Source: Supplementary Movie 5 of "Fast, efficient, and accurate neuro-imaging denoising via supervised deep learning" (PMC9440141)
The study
The authors train a neural network on pairs of still images, one taken at low and one at high laser power, to remove noise from fluorescence images of C. elegans neurons. They test it on several kinds of neuronal images.

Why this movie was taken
It is the test on neurites, which are thin and usually dim. L4 hermaphrodites were held still in a microfluidic device. Strains GT372 (gentle touch neurons) and GT366 (harsh touch neuron PVD) carry membrane-targeted mScarlet (red) and GCaMP7F; the red shown here is presumably mScarlet. Three panels side by side show three different animals; which panel is which strain is not stated. Each image is a maximum projection of a confocal stack (40 planes, 1 µm apart, 10 ms exposure, 40x objective). "Low SNR" (low signal-to-noise) marks the image taken at low laser power; "Deep Denoised" marks the network's output from it. This is not a time-lapse: changes between frames are changes of displayed image. Scale bar 5 µm.

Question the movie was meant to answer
How do neurites and background in the network's output compare with those in the low-laser-power image of the same animal?

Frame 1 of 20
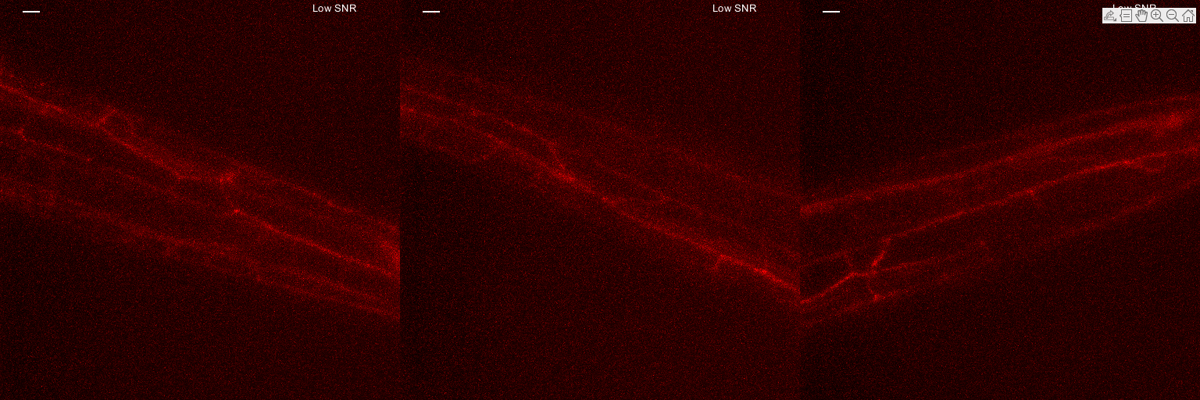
Each panel shows part of an L4 worm's body, where mechanosensory neurons run long, thin neurites lengthwise. From other work, gentle touch neurons extend mostly unbranched processes close to the cuticle, where mechanically gated channels respond to light touch, while PVD, which senses harsh touch, grows a highly branched dendritic arbor under the skin. Membrane-targeted mScarlet should outline these processes whether or not the neuron is active; the calcium reporter GCaMP7F is presumably not shown here. A neurite holds little membrane and so few fluorophores, and at low laser power it emits few photons. The experiment tests whether a trained network can recover its course.

At this starting point, all three animals have several roughly parallel longitudinal processes, with short side branches or junctions, clearest in the third animal. Those branches would suit PVD, but overlapping neurites at different depths can also appear joined in a projection, so I would not assign strains. In the enlarged first animal, one neurite is fairly continuous, but its link to a neighbouring bright patch is barely visible, and fainter processes near the body edge break into grains. Diffuse haze within the body probably combines out-of-focus mScarlet and autofluorescence. Similar grain outside the worm, where there are no neurites, is noise, so gaps along dim processes need not be real breaks.

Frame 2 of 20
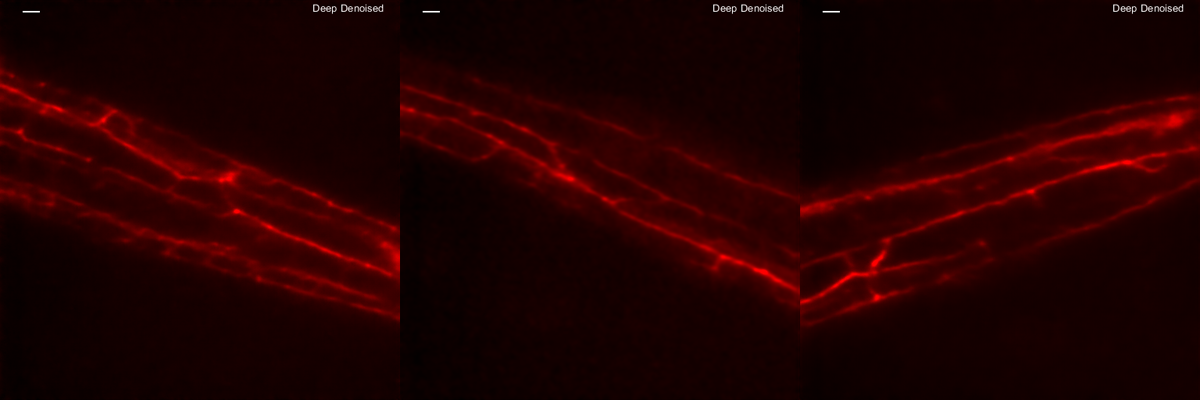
The neurons themselves have not grown or changed: these are the same three animals, with the network's estimate of their mScarlet-labelled membrane replacing the noisy image. Main processes keep their courses and now read as smooth, continuous neurites, while grain outside the worms is nearly gone, so neurites stand out from it roughly seven to twelve times better. This supports the earlier view that many gaps were photon noise rather than broken processes. The haze inside the body was not removed, however: it stays about a quarter to a third as bright as the main neurites, as it was before. The network therefore seems to treat it as real light, probably mostly out-of-focus mScarlet, because worm autofluorescence is weak under the yellow light that suits red fluorophores (PMC11708769).

In the enlarged first animal, a faint, thin link now joins the bright patch to the main neurite, and the weak band near the lower body edge reads more easily as two processes, with apparent cross-connections. Uneven bright spots could be varicosities, branch points or overlaps in the projection. The strong neurites are well supported by the low-laser-power image; the faintest links are less certain, because the network may partly infer continuity from its training. Without a high-laser-power image here, I would not count them as confirmed branches or use them to identify PVD.

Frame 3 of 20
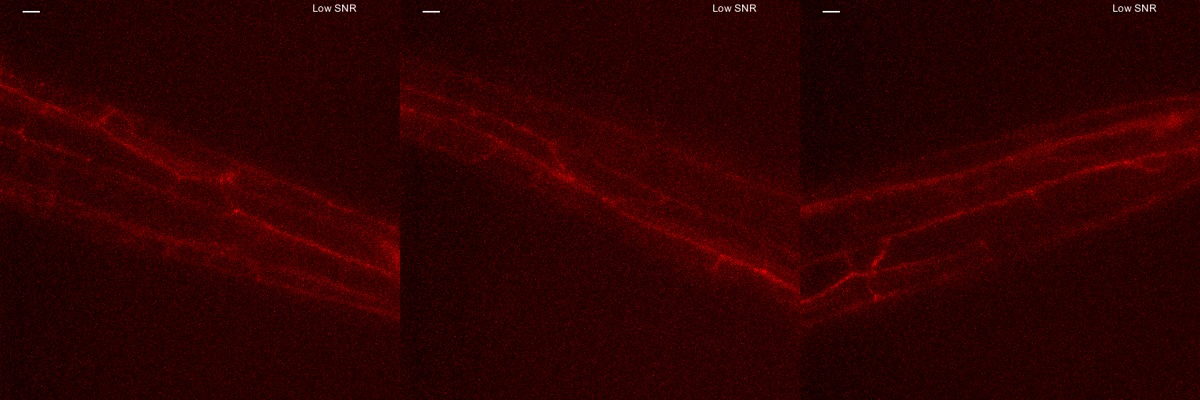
The neurons did nothing over this interval: the display has returned to the same low-laser-power images, so the neurites' apparent fading and fragmentation is low signal relative to noise, not retraction or degeneration. Taking the maximum over 40 planes also favours the brightest noise at each point, which probably helps bury thin processes.

Going back lets us check the network's output. In the enlarged first animal, the bright spot at the start of the main neurite is present here too, so it reflects real mScarlet signal, perhaps a swelling, a branch point or a process turning through depth. The two processes near the lower body edge can also be followed here as separate neurites. The faint process between the main neurites is hard to see point by point, but averaged along its length it stands clearly above the surrounding tissue, so labelled membrane probably runs there. The link to the bright patch has a weaker but continuous trace, which makes it plausible rather than confirmed. Most of the cross-connections between the two lower processes do not rise clearly above noise here and stay tentative.

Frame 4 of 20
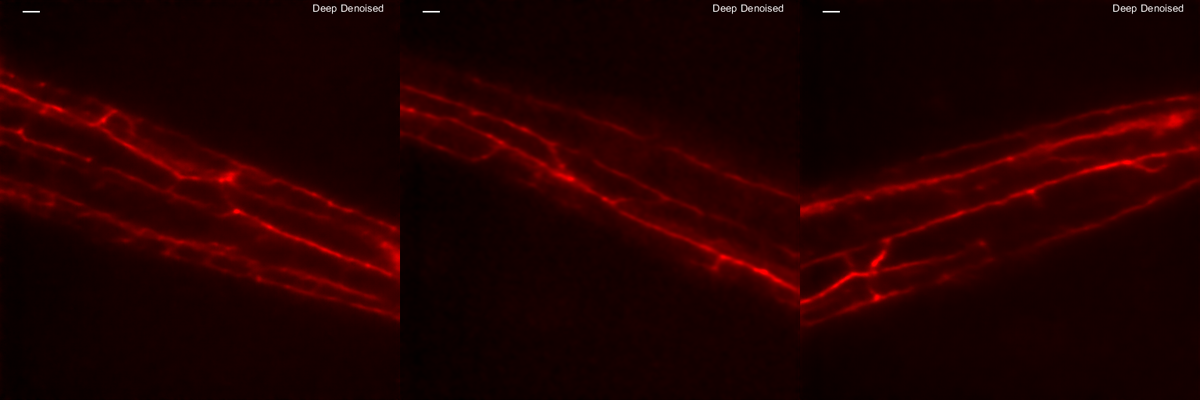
The neurons are unchanged: the same three animals are shown again through the network's output, so the neurites' recovered continuity is not regrowth. The faint link to the bright patch in the first animal reappears, but this is the same estimate shown again, so it adds no independent evidence for a branch.

The other animals offer firmer cases. In the third, the forked junction and its side branches stand out in both versions, so mScarlet-labelled membrane really lies there, though a projection cannot separate true branching from crossing processes. In the second, the curved process arching toward the main neurite is sharper now, but at low laser power it already formed a continuous line with about two-thirds of the main neurite's contrast, so its course is well supported.

Along the upper body edge of the first animal, a grainy line becomes a smooth, beaded neurite without becoming thinner: it is about 1.3 µm across at low laser power and about 1.5 µm here. Both widths are mostly optical blur, since PVD dendrites, for example, are only tens of nanometres thick in other work (PMC8321406). The network has cleaned up the neurite's course, but neither image reports its true calibre, and the size of the beads, which might be varicosities, is equally uncertain.

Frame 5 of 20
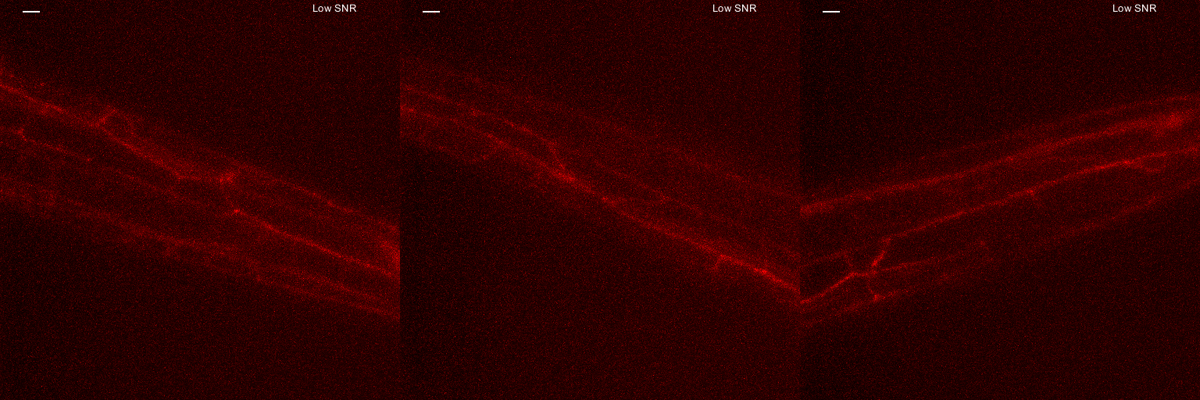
The neurons did not change: the display is back on the low-laser-power images of the same three animals. The graininess reflects the few photons collected, from which the network's output was also computed, so it is neither retraction nor beading.

What this return does clarify is the uneven labelling along the first animal's neurites. On the process near the upper body edge, the brighter beads in the network's output coincide with brighter points here, and so does the spot on the lower of the two processes at the opposite edge. More mScarlet-labelled membrane was therefore probably recorded at those places. They might be varicosities, branch points or places where the process comes into better focus, and my earlier caution now applies more to their size than to their existence. Toward the bright patch, that same upper process becomes fainter and broader, about 2 µm across instead of 1.3 µm, though it still stands above its surroundings. It may leave focus there, or two processes may overlap against the hazy body edge, so its exact course is less secure.

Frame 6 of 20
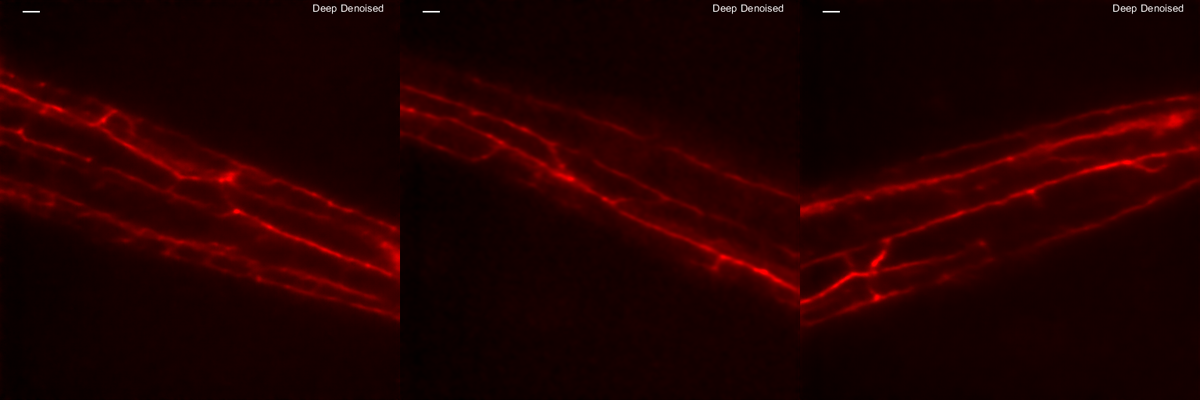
The neurons have not changed: the network's output of the same three animals is back, so the sharper neurites are not growth, and the repeat adds no independent evidence.

It does suggest another path for the main neurite in the first animal. Besides the tentative link to the bright patch, a dim process approaches the neurite's bright starting spot from the opposite direction. It fades for about 4 µm, and then a short stub of similar length leads into the spot. The low-laser-power image supports both the dim process and the stub, but shows no clear signal in the gap. The neurite may therefore continue lengthwise as a dimmer process that briefly leaves focus, with the spot marking a branch point, a swelling or a change in depth, rather than an ending. Two separate processes lying in line would look the same.

By contrast, the broad bright area at the far end of this animal's field stays diffuse in both versions, so the network has not turned it into a neurite. It could be out-of-focus labelled membrane or part of a neuron's cell body cut off by the edge of the image; these images do not decide.

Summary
Mechanosensory neurons run long, thin neurites along the worm's body. From other work, gentle touch neurons extend mostly unbranched processes near the cuticle, while PVD, one cell on each side, sends out a primary dendrite with perpendicular higher-order branches (PMC4169376) that sense harsh touch. Membrane-targeted mScarlet, presumably the signal here, outlines a neurite whether or not it is firing. A thin neurite carries little membrane and so yields few photons at low laser power.

The neurons did nothing over the movie, which is not a time-lapse. All 20 frames alternate the same two images: odd frames show the low-laser-power image of three animals, even frames the network's output. In each animal, several roughly parallel longitudinal processes keep their courses in both versions, with junctions or side branches. Their apparent fading and recovery is therefore neither retraction nor regrowth, and the repeated images add no independent evidence. The strains cannot be assigned from these images.

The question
The movie answers the visual comparison clearly, but accuracy only partly. Against the low-laser-power images (frames 1, 3, 5), the output (frames 2, 4, 6) shows brighter, smoother and more continuous neurites, and grain outside the worms almost disappears, so main neurites stand out from it roughly seven to twelve times better. Haze within the body is not removed: relative to the neurites it is as bright as before. Neurites are not thinned either; main ones stay about 1.3 to 1.5 µm across, mostly optical blur. Strong processes, the third animal's forked junction and the second animal's curved process appear in both versions, so real signal supports them. In the first animal, the faint process between the main neurites is supported when followed along its length, the link to the bright patch more weakly, and most cross-connections near the body edge hardly at all. Without a high-laser-power image of the same animals, I cannot tell whether those last were recovered or partly inferred, or whether faint processes were lost.

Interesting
First, side branches leave longitudinal neurites in the third animal, and an oblique process seems to join two neurites in the second. They could be PVD dendrites or processes crossing at different depths: the bodies are roughly 32 to 37 µm wide, so a 40 µm stack probably spans most of the body's depth and lays left and right neurites over each other. By late L4, PVD's repeating candelabra cover almost the whole body in other work (PMC8321406); no such regular series is clear here, perhaps because fine branches are too dim, the animals are younger or these are gentle touch neurons. I am confident that labelled membrane is there, but not that it branches. Tracing through the separate planes of a high-laser-power stack, in a worm of known strain, would distinguish these.

Second, bright spots along the first animal's neurites appear at matching places in both versions. They could be varicosities, membrane accumulations, branch points or changes in focus. I am fairly sure several are real signal, because they stand well above the noise at low laser power, but unsure of their cause. Mitochondrial or synaptic markers, and imaging from another angle, could test this.

Third, the main neurite in the first animal brightens abruptly at one spot and may continue beyond it as a dimmer process, across a gap of about 4 µm with no clear signal at low laser power. Thinning, a change in depth or two meeting neurites could explain this; my confidence is low. Single-neuron labelling or electron microscopy would show whether it is one continuous process.

